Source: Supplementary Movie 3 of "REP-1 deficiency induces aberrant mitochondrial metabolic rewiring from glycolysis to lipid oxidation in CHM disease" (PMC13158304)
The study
The authors silence REP-1, the Rab escort protein encoded by the gene mutated in the inherited retinal disease choroideremia, in ARPE-19 cells (a human retinal pigment epithelium line). They study glucose transporters, glucose uptake and mitochondria in these cells, and also work in medaka fish.

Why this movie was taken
It belongs to the tests of the hormone leptin on REP-1-depleted cells. Live imaging of an ARPE-19 shREP1 cell transfected with GLUT4-GFP (green), which reports where the glucose transporter GLUT4 is. Leptin is the stimulus (150 nM in the paper's other leptin experiments). Companion movies show insulin stimulation of wild-type and shREP1 cells. Single panel, green channel only. The related figure has a time point before leptin (T0) and later ones, but it is not stated whether the movie starts before leptin is added. Frame interval, total duration and scale are not given; no clock or scale bar is visible in the frames supplied.

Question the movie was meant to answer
Does the distribution of GLUT4-GFP in a REP-1-depleted cell change over time with leptin, and if so where?

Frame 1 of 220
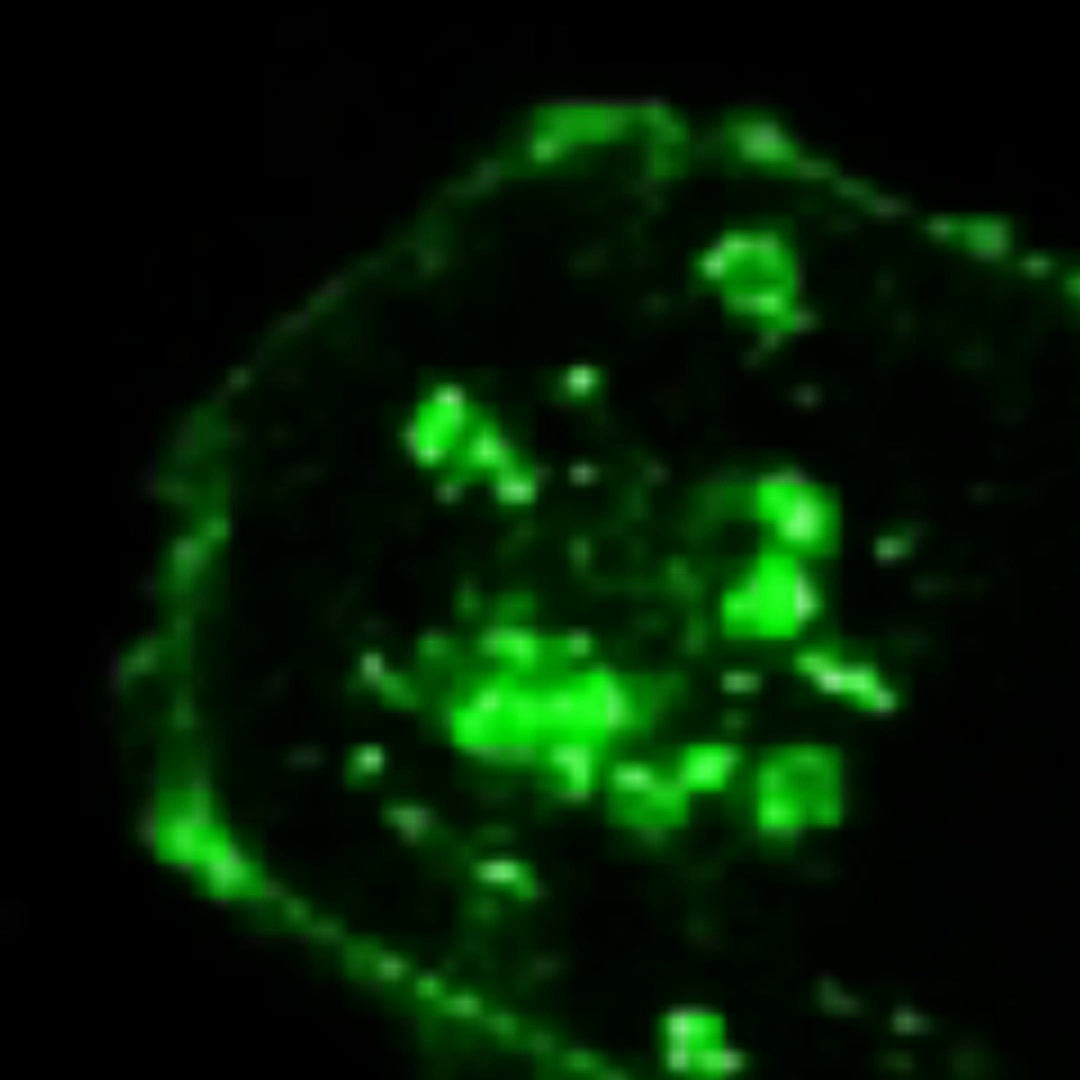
GLUT4 is a glucose transporter that cycles between internal membranes and the cell surface, and only the surface share can bring glucose into this retinal pigment epithelium cell. In muscle and fat, insulin acts through Akt to relieve the brake on Rab GTPases such as Rab10 or Rab8A, so storage vesicles move to the plasma membrane and fuse, while endocytosis returns the transporter to endosomes and the trans-Golgi region. Rabs need a prenyl anchor to sit on membranes, and REP-1 presents them for that modification. Silencing REP-1 could therefore impair this traffic, although REP-2 covers part of the job. The movie tests whether leptin, whose receptor can also feed into PI3K–Akt, shifts GLUT4 in such a cell.

Here the cell holds GLUT4-GFP in two pools. Most of the bright signal is inside, in a large central cluster, probably recycling endosomes or trans-Golgi, with small vesicle-like puncta and a few rings that suggest enlarged endosomes with transporter on their limiting membrane. A thinner, patchy pool outlines the cell edge, with thicker patches that may be membrane folds or vesicles just beneath. Surface delivery is thus not abolished, though overexpression may contribute. Whether leptin is already present is unknown, so this is a reference state rather than a proven baseline.

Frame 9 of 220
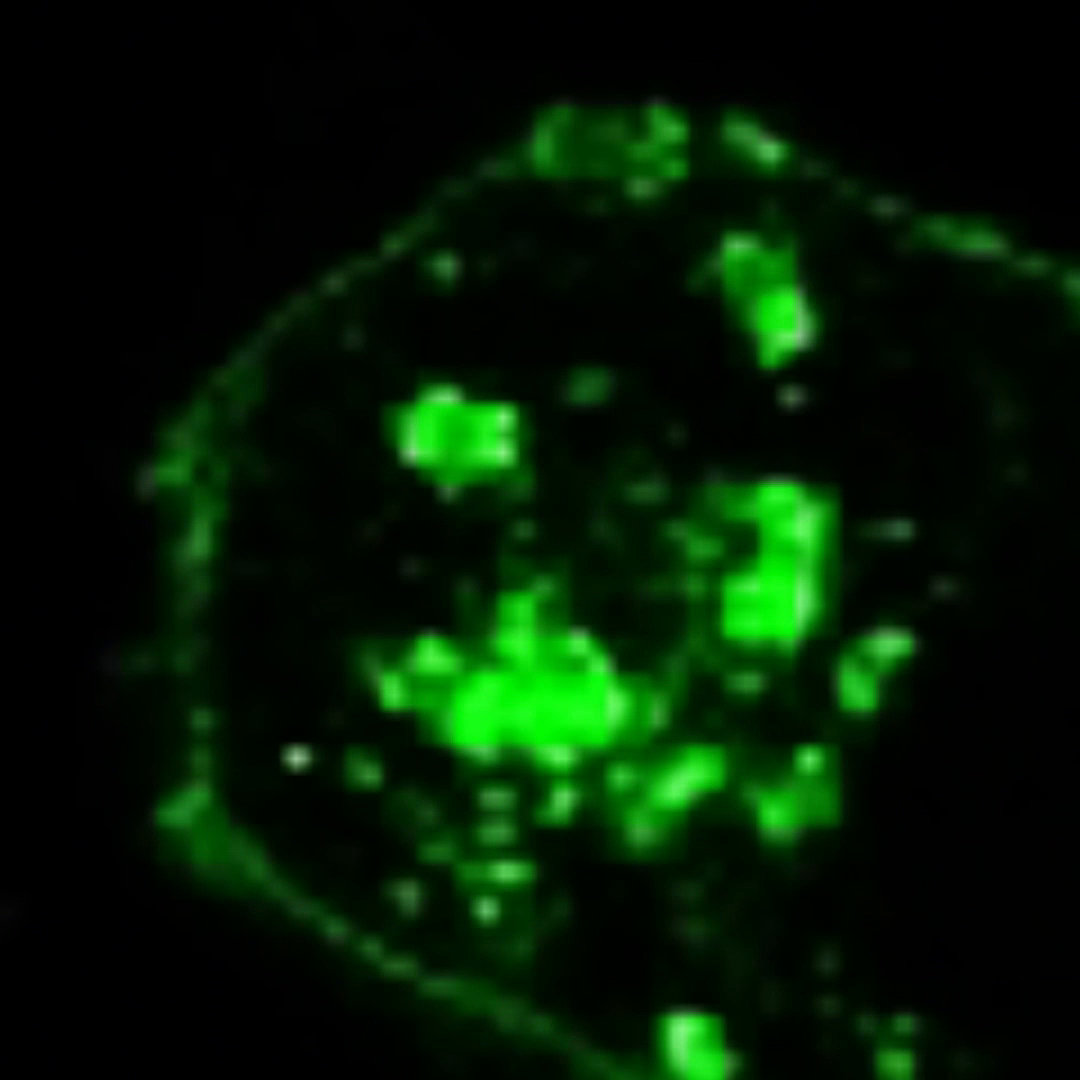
The cell's GLUT4 compartments are mobile and keep remodelling, but the transporter has not moved outward overall. An elongated chain of GLUT4-positive vesicles above the main cluster gathers into one compact body, two neighbouring bodies on the other side come to look continuous, and the main cluster broadens and puts out a short projection. This fits tethering or fusion of endosomes and tubule extension along microtubules, although vesicles crowding together or drifting into the focal plane would look the same. New puncta below the main cluster could be carriers, but their direction cannot be followed: the same image is held over several frames, so the abrupt steps reflect sparse sampling.

At the surface, the thick corner patch dims and the patch at the top becomes mottled while the thin outline persists. Folds flattening, local endocytosis or a focus shift could explain this. REP-1 depletion has therefore not frozen GLUT4 membranes, and there is no leptin-like surface gain yet.

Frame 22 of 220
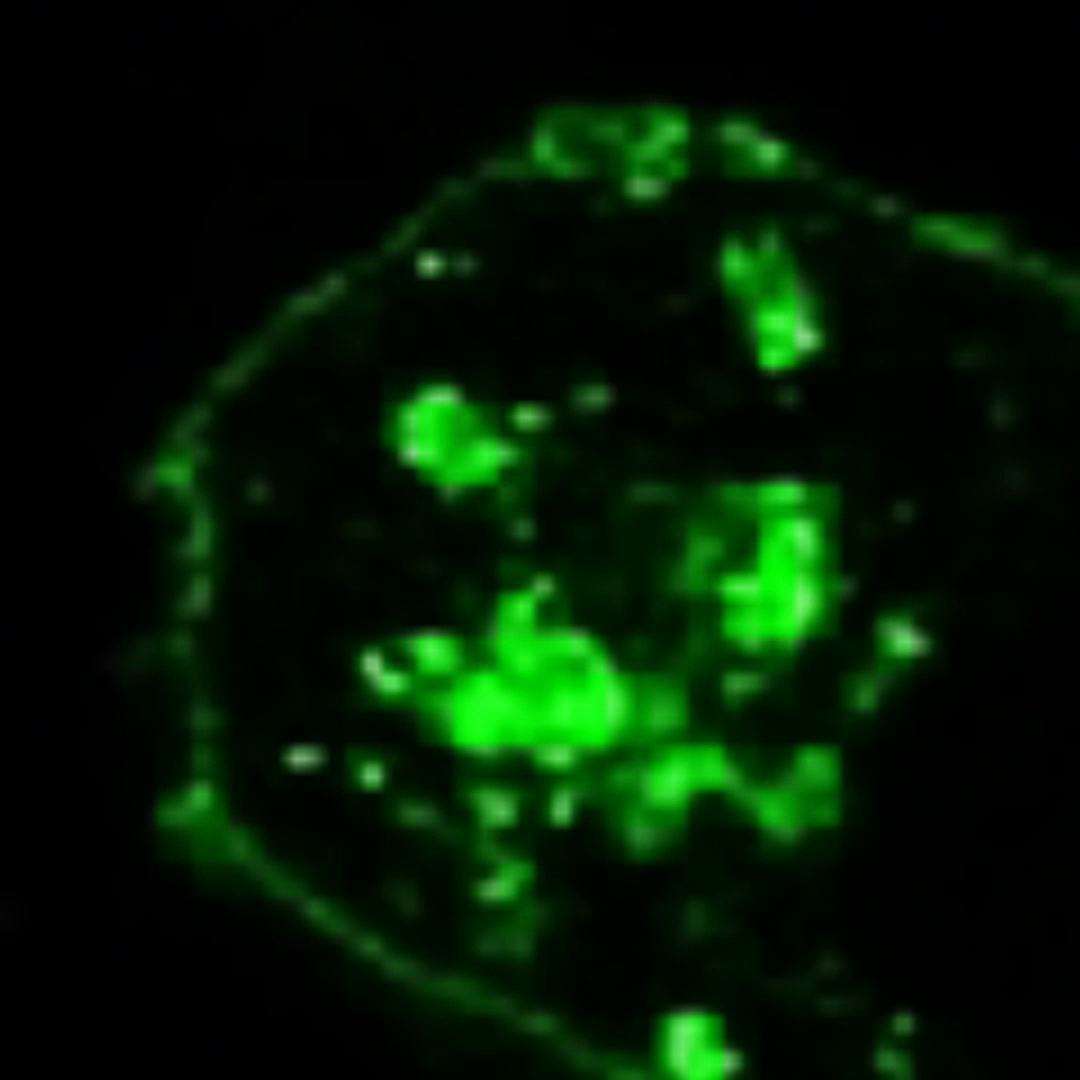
GLUT4 compartments now show membrane leaving as well as gathering, so the internal pool appears to be exchanging material rather than only coalescing. The compact body above the main cluster first extends a small protrusion on its inner side, then rounds up with a separate punctum beside it, as expected if a carrier had budded off. The curved structure near the other large body separates into two spots, and the inner one then fades, by fission and movement out of focus or dispersal. Conversely, two bodies beneath the main cluster become bridged, and the puncta below it become fewer and more clumped. Crossing or overlapping vesicles could mimic any of these steps.

At the surface, the hazy band along one side narrows into a sharper, beaded line, perhaps as a fold flattens or submembrane vesicles disperse, though focus could contribute. Brighter puncta near the upper edge are not seen fusing, and the large internal stores remain. There is still no clear net shift to the plasma membrane.

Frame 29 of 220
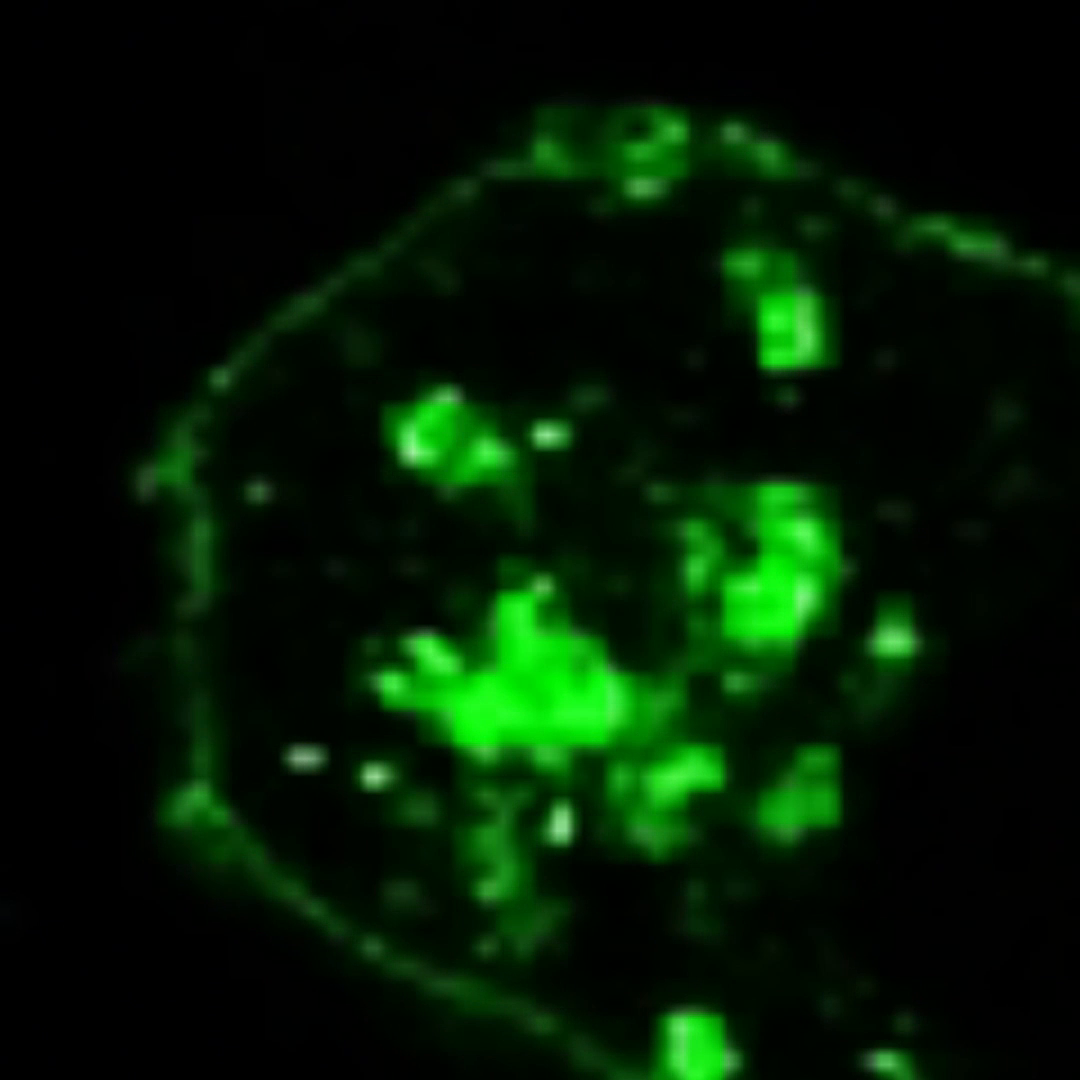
The GLUT4 compartments keep making and breaking contacts, with no net movement outward. The bridge between the two bodies beneath the main cluster is gone and they are separate again, so what I noted earlier was probably brief tethering, a short-lived tubule or overlap rather than stable fusion. On the cluster's other flank, the ring-shaped vesicles lose their open outline and look continuous with it. The compact body above now has a dim centre and bright rim, as if transporter lies on the limiting membrane of an enlarged endosome, although a slightly different optical slice could reveal the same shape.

The pair of puncta near the upper side of the cell disappears. They could have fused with the plasma membrane, but the nearby membrane does not brighten, so moving out of focus is equally plausible. The thick patch at the top dims further while the thin outline persists, giving no sign yet of leptin-driven surface gain.

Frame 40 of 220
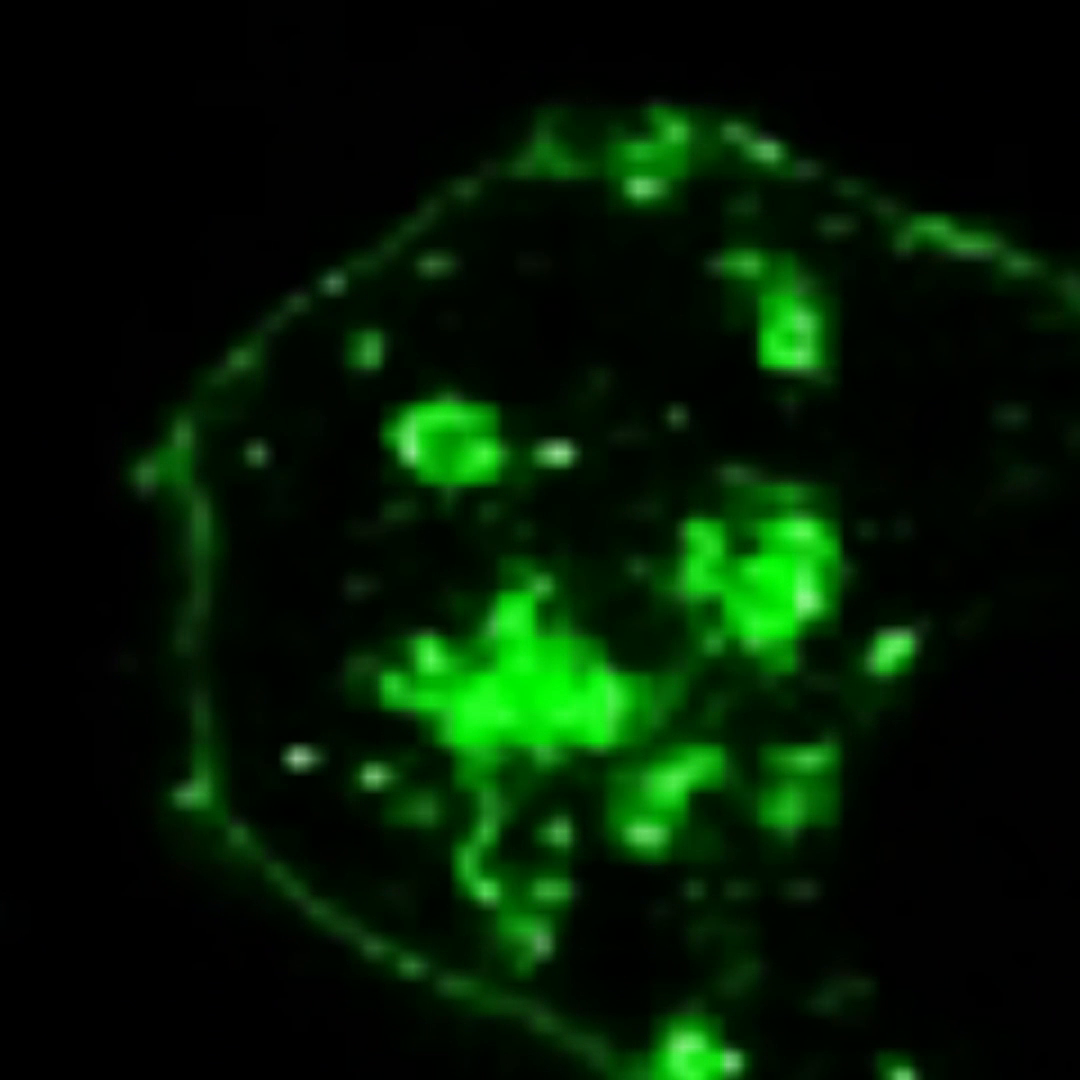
The GLUT4 compartments are still exchanging membrane locally, and one of them now looks more convincingly like a large endosome. The compact body above the main cluster draws in its side lobe and becomes a rounded ring with a dim centre; because the ring persists through two successive changes in the image, transporter on a limiting membrane is now more likely than a chance optical slice. The punctum beside it stays put, so if it budded off as a carrier, it has not gone to the surface. Below the main cluster, hazy signal sharpens into a thin curved strand reaching toward puncta, probably a recycling tubule, although aligned vesicles would look the same.

Two puncta appear or brighten just inside the upper flank, and the nearby membrane becomes more beaded. They could be carriers arriving, newly internalised endosomes or vesicles entering focus; no fusion is visible. The large stores remain, with no clear net gain at the surface.

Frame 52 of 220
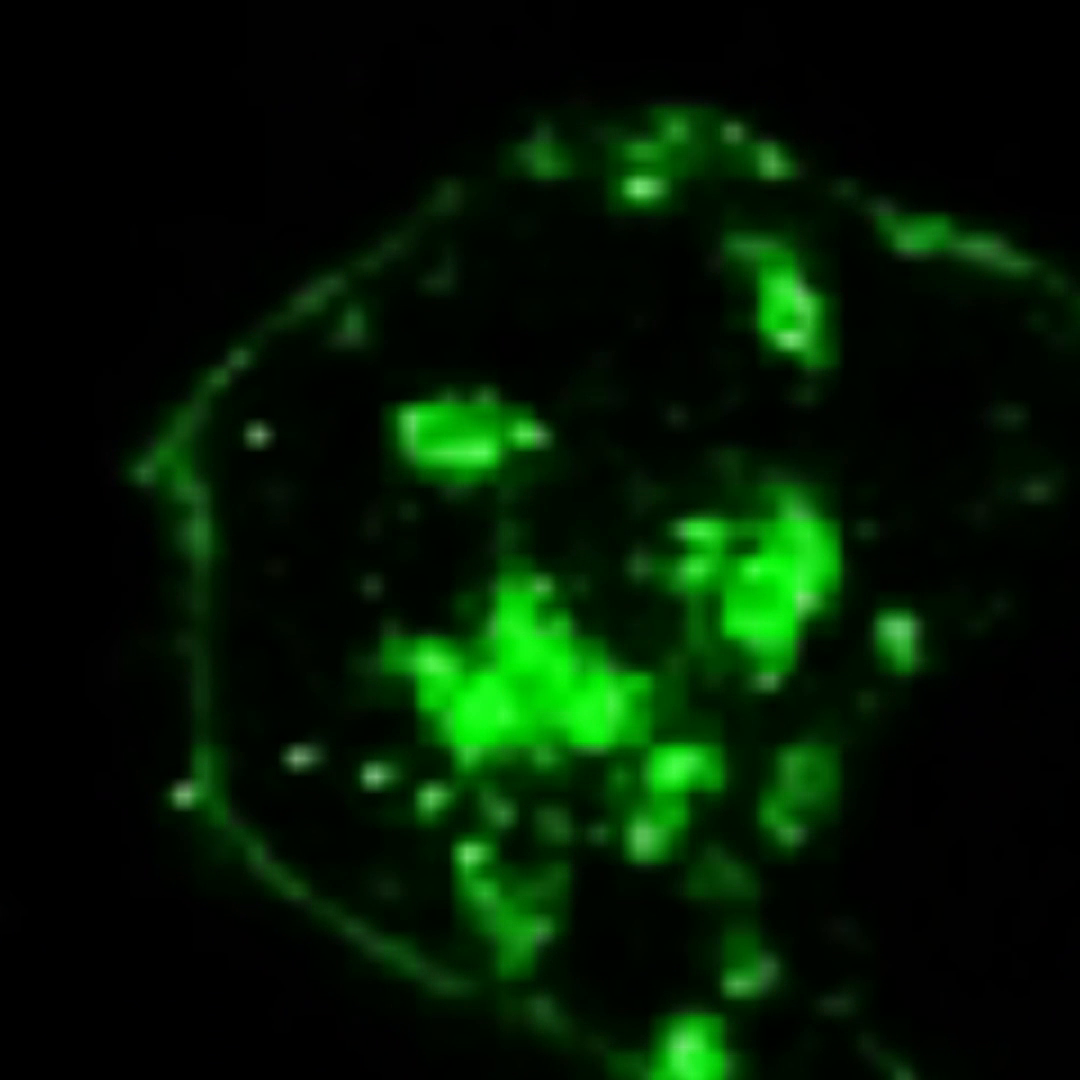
The GLUT4 compartments are still trading membrane with their neighbours rather than sending it outward. The strand below the main cluster breaks into separate puncta while its far end stays as a clump. A recycling tubule splitting into carriers would do this, but so would aligned vesicles separating or a tubule tilting out of focus. The ring-like endosome above the cluster then elongates toward its companion punctum until the two touch. If that punctum budded off earlier, it now appears to be tethering back rather than heading for the surface, although fusion cannot be told from close contact.

A new compartment appears near the lower edge, either arriving from elsewhere or entering focus. Inside the upper flank, the two puncta I noted as possible carriers fade without the adjacent membrane brightening, so delivery there remains unsupported. The patch at the top breaks into dimmer spots and the lower outline becomes less continuous. There is still no net surface gain.

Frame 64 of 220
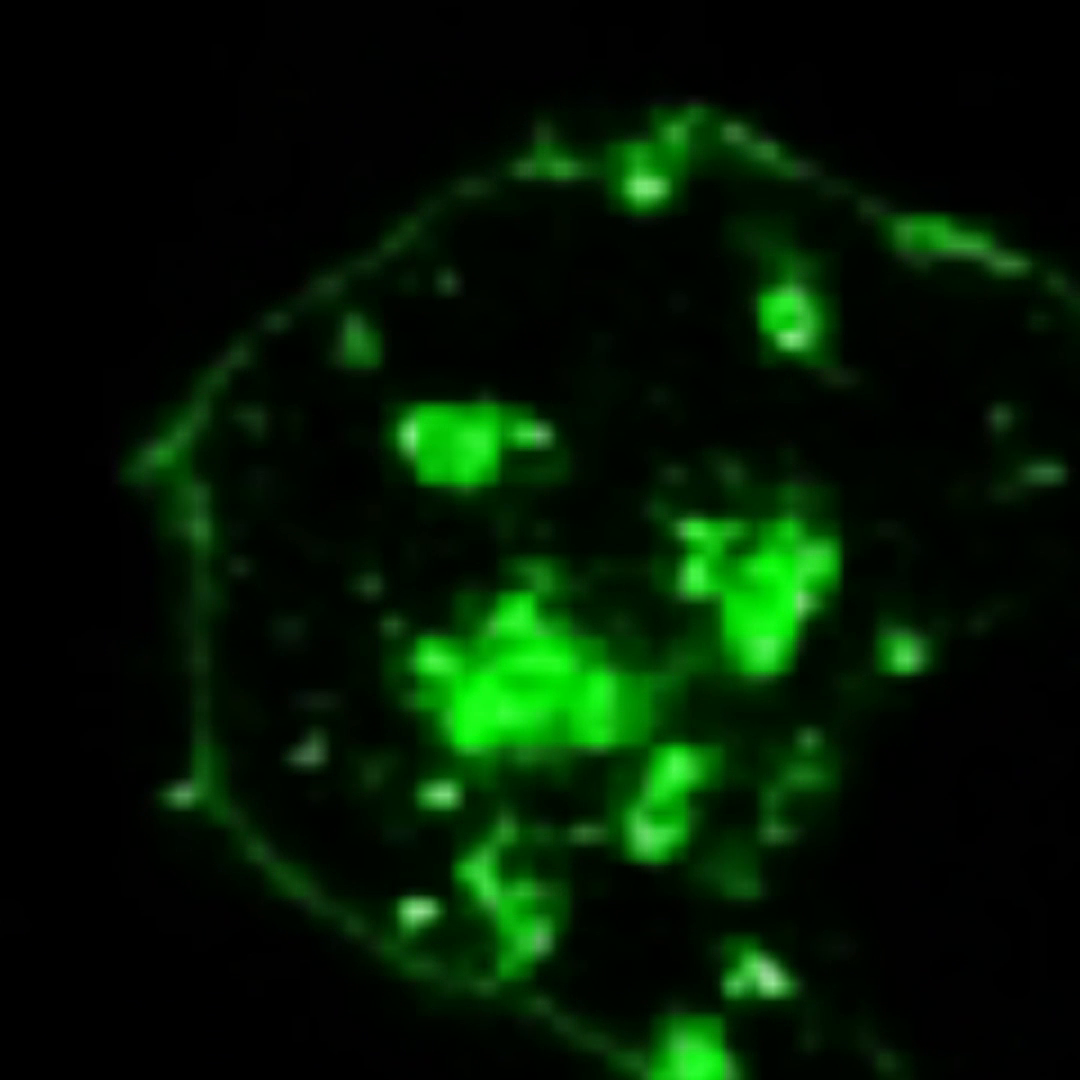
The two bodies that were briefly bridged beneath the main cluster now go separate ways, so that bridge was not the start of a stable fusion. The farther body keeps losing its GLUT4 signal, with about a third of what it had at frame 52 gone by frame 64, as if it were emptying, dispersing or leaving the focal plane. The nearer one, which had looked like two separate lobes, draws those lobes together into one elongated, waisted shape. Partial fusion of two vesicles would do this, as would one endosome changing shape. The clump near the lower edge splits into puncta and then re-forms as a curved strand, as a tubular endosome that divides and reconnects might, although vesicles regrouping would look the same. The ring-like endosome above the cluster fills in while its companion punctum stays in contact, so the case for a hollow vesicle weakens; an optical section nearer its cap, or vesicles inside it, could explain this.

A bright punctum appears between the strand and the lower membrane and stays there, so it could be a docked carrier or an endosome, but it has not visibly fused. The top patch resolves into a sharper line, and the lower outline regains continuity, so its earlier gap was probably transient or focal. The large stores remain, with no clear surface gain.

